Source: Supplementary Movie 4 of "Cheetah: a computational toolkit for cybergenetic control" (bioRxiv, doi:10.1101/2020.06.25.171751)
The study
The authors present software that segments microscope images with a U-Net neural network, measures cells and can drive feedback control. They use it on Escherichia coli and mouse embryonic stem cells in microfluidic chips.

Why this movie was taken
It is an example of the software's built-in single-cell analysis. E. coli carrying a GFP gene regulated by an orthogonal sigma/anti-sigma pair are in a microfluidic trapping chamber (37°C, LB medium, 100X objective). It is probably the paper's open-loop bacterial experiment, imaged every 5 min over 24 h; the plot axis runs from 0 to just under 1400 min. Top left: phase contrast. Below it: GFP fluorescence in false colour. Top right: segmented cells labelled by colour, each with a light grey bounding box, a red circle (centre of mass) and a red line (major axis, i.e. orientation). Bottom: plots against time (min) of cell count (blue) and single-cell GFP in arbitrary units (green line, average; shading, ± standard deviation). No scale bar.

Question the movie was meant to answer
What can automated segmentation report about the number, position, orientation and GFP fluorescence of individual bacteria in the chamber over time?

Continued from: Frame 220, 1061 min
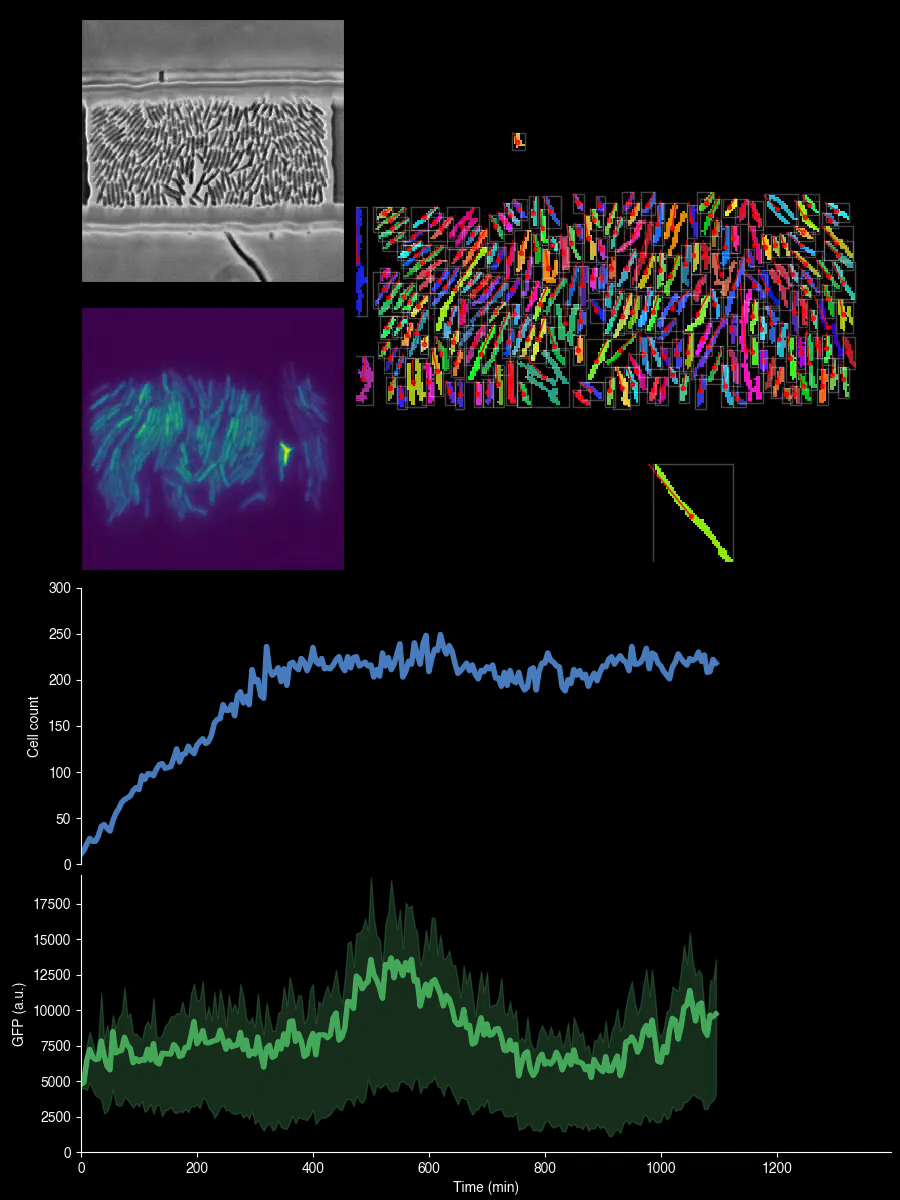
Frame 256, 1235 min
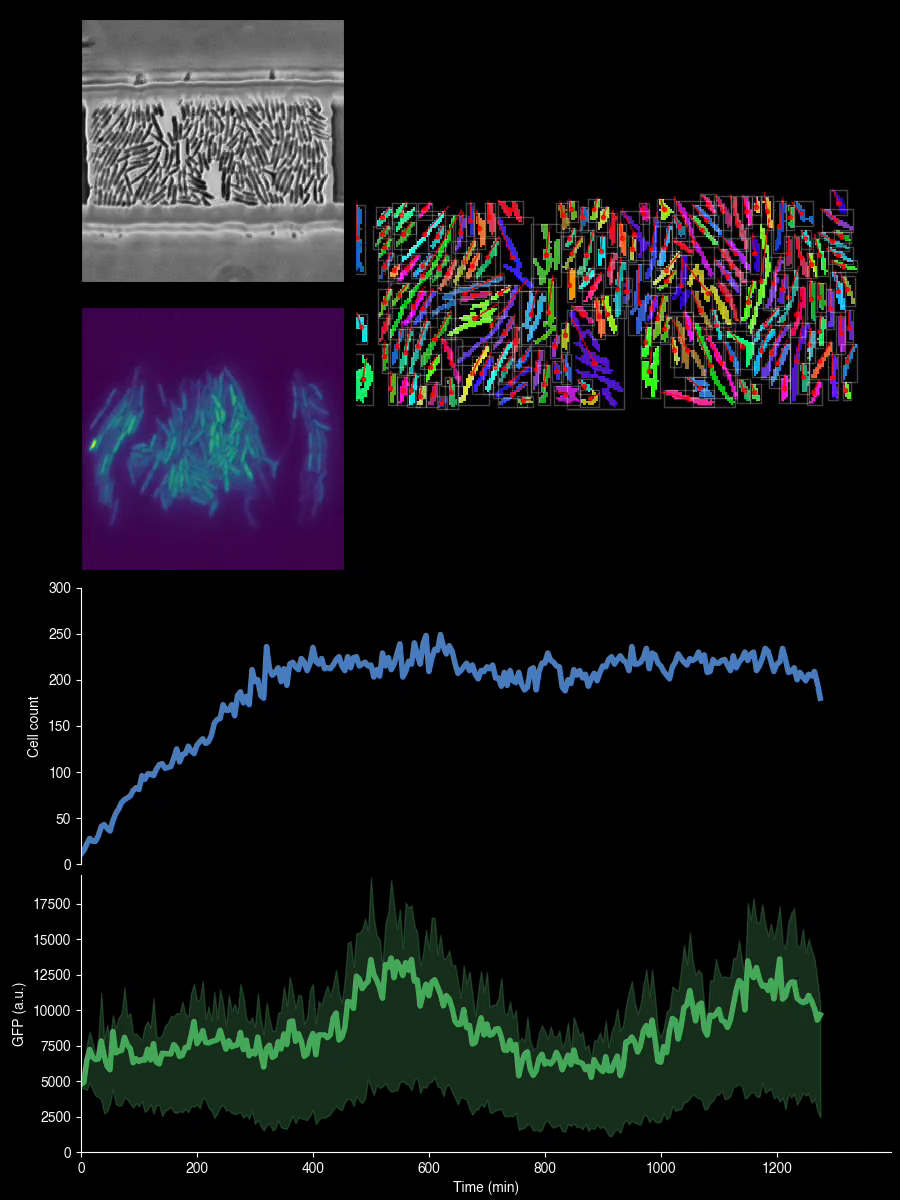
A second GFP peak turns over while the chamber stays essentially full. Mean GFP reached about 13,500 between 1150 and 1210 min on the plot's clock, matching the first peak, then fell to roughly 10,000. The spread's lower edge drops from about 4,000 to 3,000. Meanwhile the near-dark band beside the founding end widens from about a tenth to a fifth of the chamber's length, between bright central cells and a GFP-positive strip at the end wall. Since it stays packed with rods, a low-expressing lineage is probably spreading there and pulling the mean down. Faster dilution or less free sigma could add to the fall, and fluorescence focus isn't excluded. Two peaks are too few to establish an oscillation.

At the band's edge the bright triangular cell becomes Y-shaped and its arms lengthen. In other work, branching of E. coli follows misplaced division and wall synthesis (PMC5515816); its cause here is unknown.

The chamber stayed packed, with counts near 215-235, until about 1177 min. Gaps then appear from 1192, and at 1235 deep notches open from both long sides within one 5-min step. The count dips to about 180, its lowest since the chamber filled. So abrupt a loss suggests that groups slipped out together, though none is caught leaving; merged outlines beside the gaps exaggerate the drop.

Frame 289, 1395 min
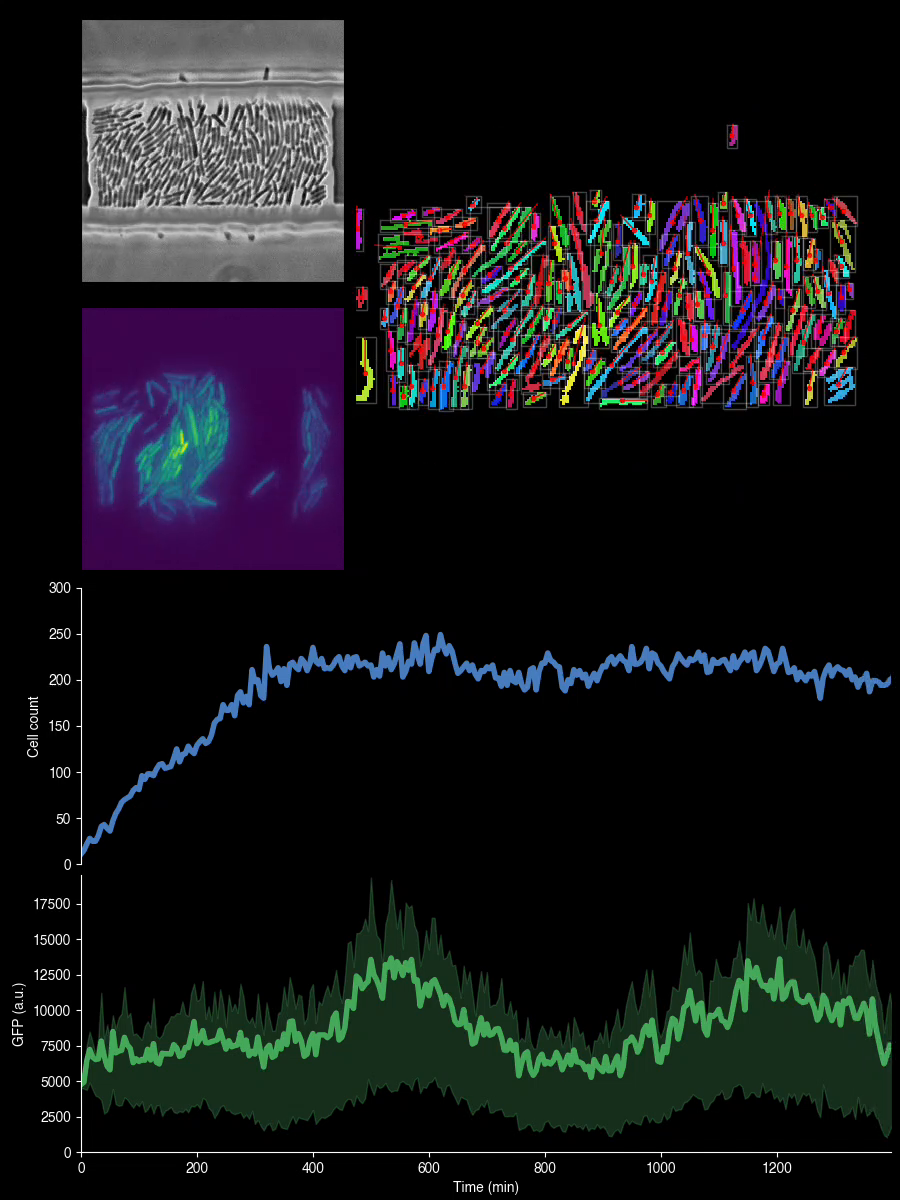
The full population quickly closes its gaps while low expressers take over more of it. The deep notches largely close within 5 min and a smaller gap at 1318 min closes by 1342. Five minutes is far shorter than a doubling, so neighbouring rods must have slid and turned into the space under growth pressure, with division then restoring numbers. The count recovers from about 180 to just over 200, then runs near 190-210, slightly below its earlier level; the average segmented object is larger than at 1061 min, so longer cells or merged outlines may account for this.

Mean GFP holds around 9,000-10,500 until about 1360 min on the plot's clock, then drops to 6,300 and recovers to near 7,500 where the plot stops, at about 1397 on its clock (1352 by frame time). The last nine frames aren't plotted, but the companion analysis of this run (Supplementary Movie 1) stays low to the end. The spread's lower edge sinks to roughly 1,000. The near-dark band widens to about a third of the chamber's length, leaving a GFP-positive strip at the founding-end wall, and its few bright rods dwindle to one. That rod shines amid packed, dim neighbours, so the band reflects real differences between cells rather than defocus. Spread of low-expressing lineages, as bright ones are displaced, probably drives part of the fall; reduced free sigma could add to it.

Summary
In these E. coli, free orthogonal sigma factor drives GFP synthesis, its anti-sigma restrains it, and growth dilutes the product. Fewer than about twenty founders, doubling every 37-40 min, spanned the chamber's width by 78 min and filled most of it by 363 min. The count then stayed mostly at 190-250. Gaps opened repeatedly from the long sides and closed within about 5-30 min, the quickest by rods sliding in under growth pressure. Cells hanging over these sides into the channels, one of them lost at 242 min, show a route of escape. Growth pressure turned many rods toward those sides, although local alignment kept reorganising.

Mean GFP was roughly 6,000-9,000 until about 430 min on the plot's clock (about 3% ahead of frame times), peaked near 13,500 at 540-570, fell to about 6,000-6,500 after 760, rose after about 935 to a second peak near 13,500 at 1150-1210, and was near 7,500 where the plot stops at about 1397, nine frames before the movie ends. Bright and near-dark cells coexisted throughout most of the run. The movie doesn't separate changes in free sigma, dilution or lineage composition. Phase-contrast detail is steady, but a change in fluorescence focus isn't excluded.

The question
Partly answered. Segmentation reports number, position and orientation in every frame, and mean GFP with its spread over most of the run. It captures filling (0, 247 min), the steady packed population (712-1395 min), changing alignment and the two GFP peaks.

Individual values are less secure. Touching rods are fused at 0 min, giving a count near 10, and merged outlines persist at 712 min. Fragments of the far end wall and cells in the channels are counted too, such as the long body at 1061 min. Loosening changes the count by separating or merging outlines. Early GFP differs between this plot and the companion analysis (Supplementary Movie 1), which starts high and falls. Trends in the filled chamber are therefore more reliable than exact counts or the properties of merged objects. The display shows no lineages, and individual GFP values appear only as mean and standard deviation, so it can't show which cells changed expression.

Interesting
1. A packed, near-dark band grows from about a tenth of the chamber's length at 1061 min to a third at 1395 min, when one bright rod remains inside it. Low expression is probably inherited, through sigma/anti-sigma imbalance or plasmid loss. I am confident of the spread, unsure of its cause. Lineage tracking, a constitutive second reporter and plating or sequencing of recovered cells would test this.

2. Mean GFP rises and falls twice while the chamber stays nearly full. Free sigma, growth rate or drifting lineages could be responsible. The excursions are clear in the measurements, but a circuit origin is uncertain and two peaks don't establish oscillation. Replicate chambers with a constitutive reporter, focus controls and single-cell growth rates would separate these.

3. Some cells stop dividing normally. One GFP-positive cell spans the chamber from about 570 to 838 min, others trail as filaments into the channels, and a bright cell near the founding end becomes triangular, then Y-shaped, from 1027 min. Branching in E. coli has been tied to misplaced division and wall synthesis (PMC5515816). The abnormal shapes are clear; DNA damage, envelope stress or the circuit itself are only guesses. Membrane and DNA stains, an SOS reporter and strains without the circuit would test them.

